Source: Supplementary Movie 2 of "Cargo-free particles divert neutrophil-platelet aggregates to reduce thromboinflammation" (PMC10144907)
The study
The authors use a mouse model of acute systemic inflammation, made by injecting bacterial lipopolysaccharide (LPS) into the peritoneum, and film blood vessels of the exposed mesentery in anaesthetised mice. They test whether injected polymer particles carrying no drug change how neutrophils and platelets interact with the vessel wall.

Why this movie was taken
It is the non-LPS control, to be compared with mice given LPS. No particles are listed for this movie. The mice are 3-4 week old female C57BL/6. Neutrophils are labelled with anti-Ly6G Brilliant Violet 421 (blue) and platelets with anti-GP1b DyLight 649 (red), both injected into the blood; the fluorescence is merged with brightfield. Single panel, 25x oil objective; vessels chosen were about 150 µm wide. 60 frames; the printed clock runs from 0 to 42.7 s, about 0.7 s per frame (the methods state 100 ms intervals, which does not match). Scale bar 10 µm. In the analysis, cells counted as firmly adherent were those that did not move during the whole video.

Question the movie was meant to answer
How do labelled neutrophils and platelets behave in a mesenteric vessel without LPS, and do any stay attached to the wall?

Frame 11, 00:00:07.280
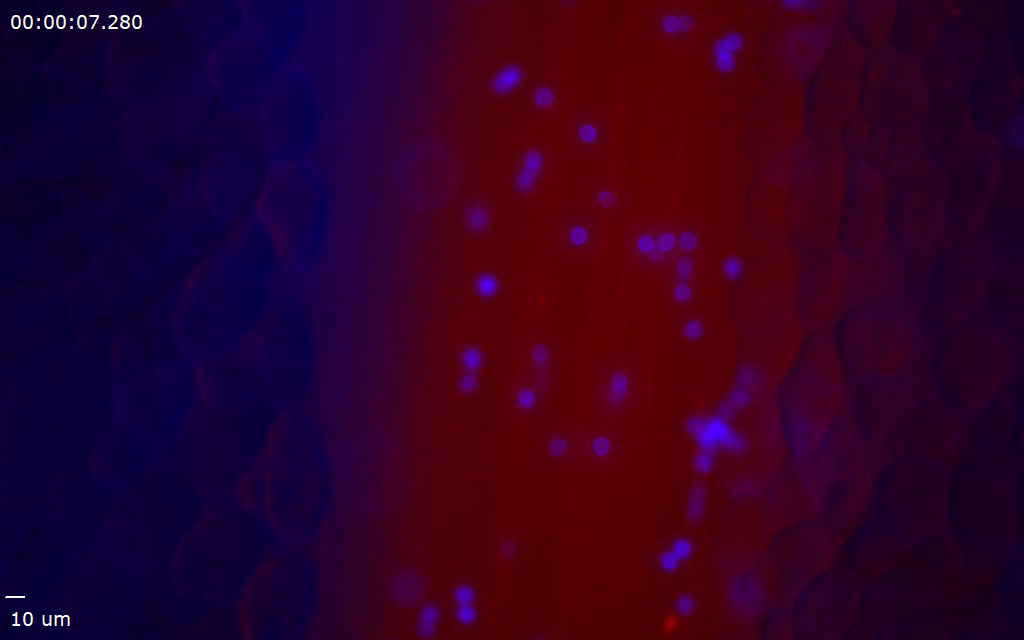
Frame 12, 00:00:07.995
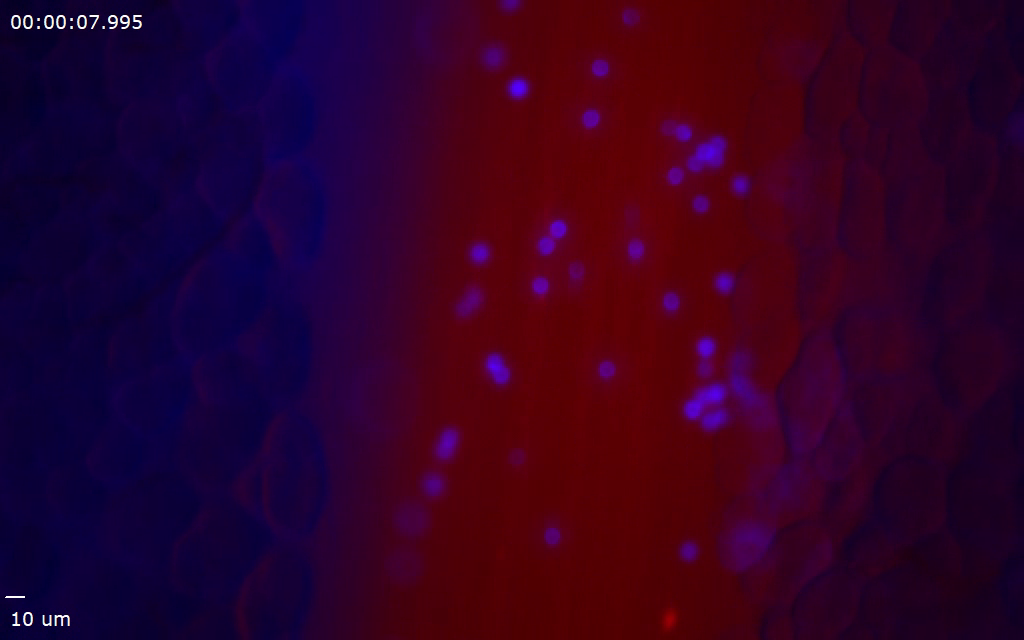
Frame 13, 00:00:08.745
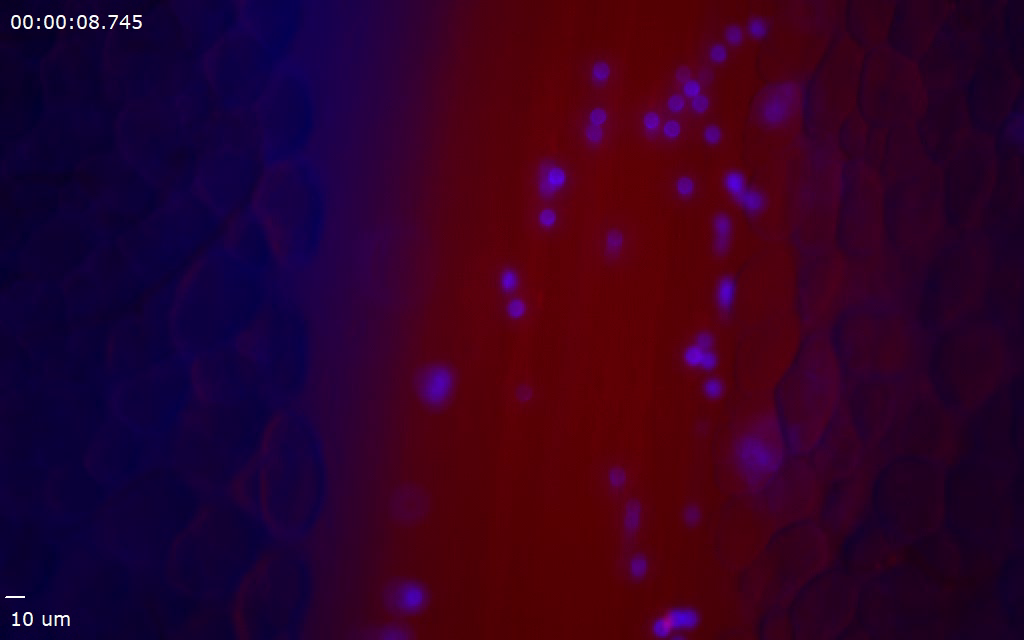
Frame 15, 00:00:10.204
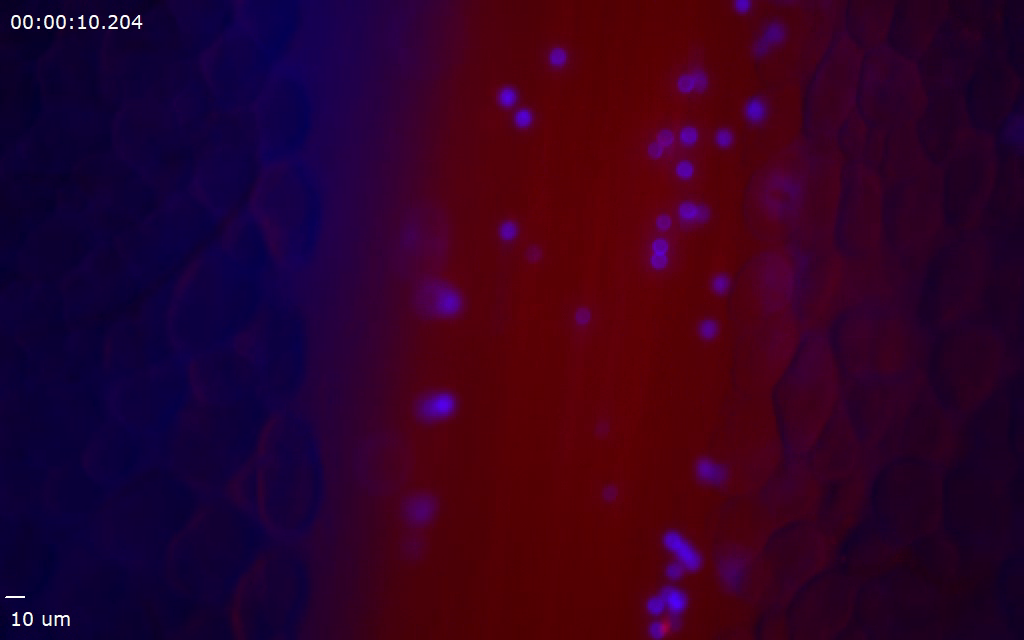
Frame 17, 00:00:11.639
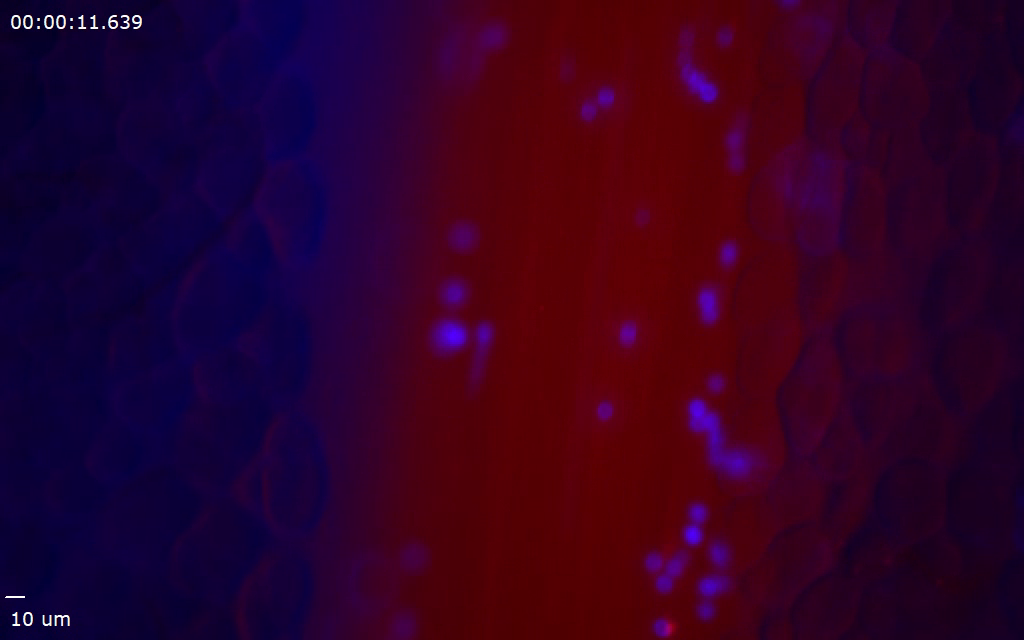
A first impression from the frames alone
The second attached platelet site brightens late, around a time when neutrophils crowd it. The faint GP1b signal keeps a nearly fixed place relative to the brighter spot, allowing for slow tissue movement, and becomes two to three times brighter from about 37 s while the other spot does not. At 36.9 s three neutrophils surround it, and a crowd is still around it at 37.6-38.4 s. Platelet recruitment there is plausible; a neutrophil could also have delivered a platelet it carried, which would be a way to seed wall-attached platelets. The coincidence is a single event, and the spot being moved into better focus is a serious alternative.

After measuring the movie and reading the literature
One wall-attached platelet spot suddenly brightens
In one video of an uninflamed mouse vessel, one of two platelet-marker spots stuck to the wall became about twice as bright within 0.7 s and stayed so for the last nine frames, in the same frame in which rolling neutrophils and extra platelet signal were at the spot; whether the neutrophils brought the extra material is untested.

What cannot be tested here comes first. This is one event, at one of two fixed spots, in the only non-LPS movie. A handover between cells would take place between frames 0.7 s apart, in merged, compressed video. Cause is therefore inferred throughout.

What is seen is firm. The fainter spot keeps its place apart from slow drift and rises in one step at frame 52 (36.9 s), 2.3-fold in peak and 1.9-fold in summed light. The other fixed spot does not change, and 53 empty sites show nothing like it. If the spot had only come into focus, its total light should have changed little. It rose at every radius, the spot's overall size stayed the same, and neutrophils nearby were no sharper. Some narrowing along the flow speaks the other way, so I leave refocusing at about 9%. Most likely, platelet material joined an attached platelet.

Did neutrophils bring it? The vessel is crowded with moving neutrophils. One lies within 20 pixels of the spot in 35% of earlier frames, and 15 such visits changed nothing. Frame 52 is less ordinary: three neutrophils surround the spot and two strong red dots lie beside it. That pairing is unique to this frame at the strict threshold, and two dots above a lower threshold were never found in 4,380 random samples. One dot then moves away on a roughly straight path for three frames near neutrophils. Strong red dots beside neutrophils are not simply colour leakage, although weak ones may be.

Three results weigh against delivery. Seven earlier frames with platelet-bearing neutrophils beside the spot produced no step. A platelet arriving by any route would itself look like an extra dot. And in a neutrophil-depleted LPS mouse, one wall site gained platelet signal with no neutrophil, then lost it later, so neutrophils are not required. I put delivery and independent capture at about 40% each.

Other movies do not settle it. Candidate gains were found in four of five, but many are focus changes or moving platelets; of seven inspected, three lasted, and none shows delivery.

The paper says this control has minimal platelet adhesion and counts only what stays still throughout. Its figures that I opened (4, 6, 7 and Supplementary 7) show end-point counts under LPS. It is the nearest known work: neutrophils and platelets reach the inflamed wall together. What remains new is small: the timing of a single gain on an uninflamed wall. Raw channels at high speed, over many sites, would decide.

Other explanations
1. Independent capture of a flowing platelet, neutrophils coincidental, about 40%. For: a neutrophil centre is within 20 px in 35% of frames 1-51; 15 such events gave a median change of 0.04, max 5.7; 0 of 7 earlier platelet-bearing frames gave a step; a site in neutrophil-depleted Movie 6 gained signal with no neutrophil (about 6 to about 45). Against: two strong neutrophil-associated dots in exactly the step frame.
2. Local refocusing or wall tilt, about 9%. For: sy fell 5.6 to 4.4 px; breathing motion. Against: summed light rises at all radii, RMS size unchanged, control spot and neutrophils no sharper.
3. Replacement: old platelet lost by frame 50-51, a new one lands there, about 8%, route unspecified. For: dim frames 50-51. Against: frames 3 and 14-16 were dim too and recovered without a step; place kept.
4. Same platelet showing more marker, about 2%. For: same place. Against: too fast and large (inference).
5. Codec or blue bleed-through as the cause, about 1%. For: near-neutrophil noise at D 5-6. Against: the spot stays bright without neutrophils in 4 of the last 5 frames.
Remaining 40%: delivery, as above.

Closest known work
Nearest that I opened: PMC10144907 (the source). Same: platelets and neutrophils come to the mesenteric wall together, and neutrophil depletion lowers platelet adhesion. Differs: LPS mice, end-point counts, platelets staying on neutrophils that stay bound. Left as new: the timing of one gain at one platelet site without LPS, with no neutrophil staying.
PMC5116072 (opened, passages): activated platelets bind intravascular neutrophils through P-selectin/PSGL-1 and receive vesicles; no platelet is left on a wall in the passages read.
PMC6255980 (review, opened, passages): cites by title adherent platelets binding flowing neutrophils and enabling their transfer to endothelium (Kirton & Nash 2000, itself not opened), which is the reverse handover.
PMC6572270 (opened, passages): platelet-leukocyte complexes adhere to TNF-stimulated endothelium in a flow chamber.
PMC1550823 (search opening only, not opened): liver platelet and leukocyte adherence in septic rats.
Searches cover titles and abstracts only, so lack of a direct precedent is weak evidence.

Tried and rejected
Focus as the main cause: disfavoured. Any neutrophil contact as sufficient: rejected, 15 events, median change 0.04. A platelet-bearing neutrophil nearby as sufficient: rejected at D>5, 0 of 7 earlier frames. Neutrophils as necessary for a wall gain: contradicted by 1 inspected site in depleted Movie 6, in an LPS mouse. Codec as the source of strong red dots near neutrophils: disfavoured at D>8, not at D 5-6. Neutrophil flow by cross-correlation: weak, mean -72 px/frame at correlation 0.20, twice the moving dot's speed, and unreliable near frame 52. Checks gave no output and a check crashed; they were rerun in other form. Automated gain counts are not used as rates. In Movie 1, (649,426) and (657,508) were transient, (547,361) intermittent; (689,538) and (650,479) lasted but are confounded by a focus dip or a bound neutrophil. Green channel was empty. Not possible here: raw unmerged channels, faster imaging, a second non-LPS movie.

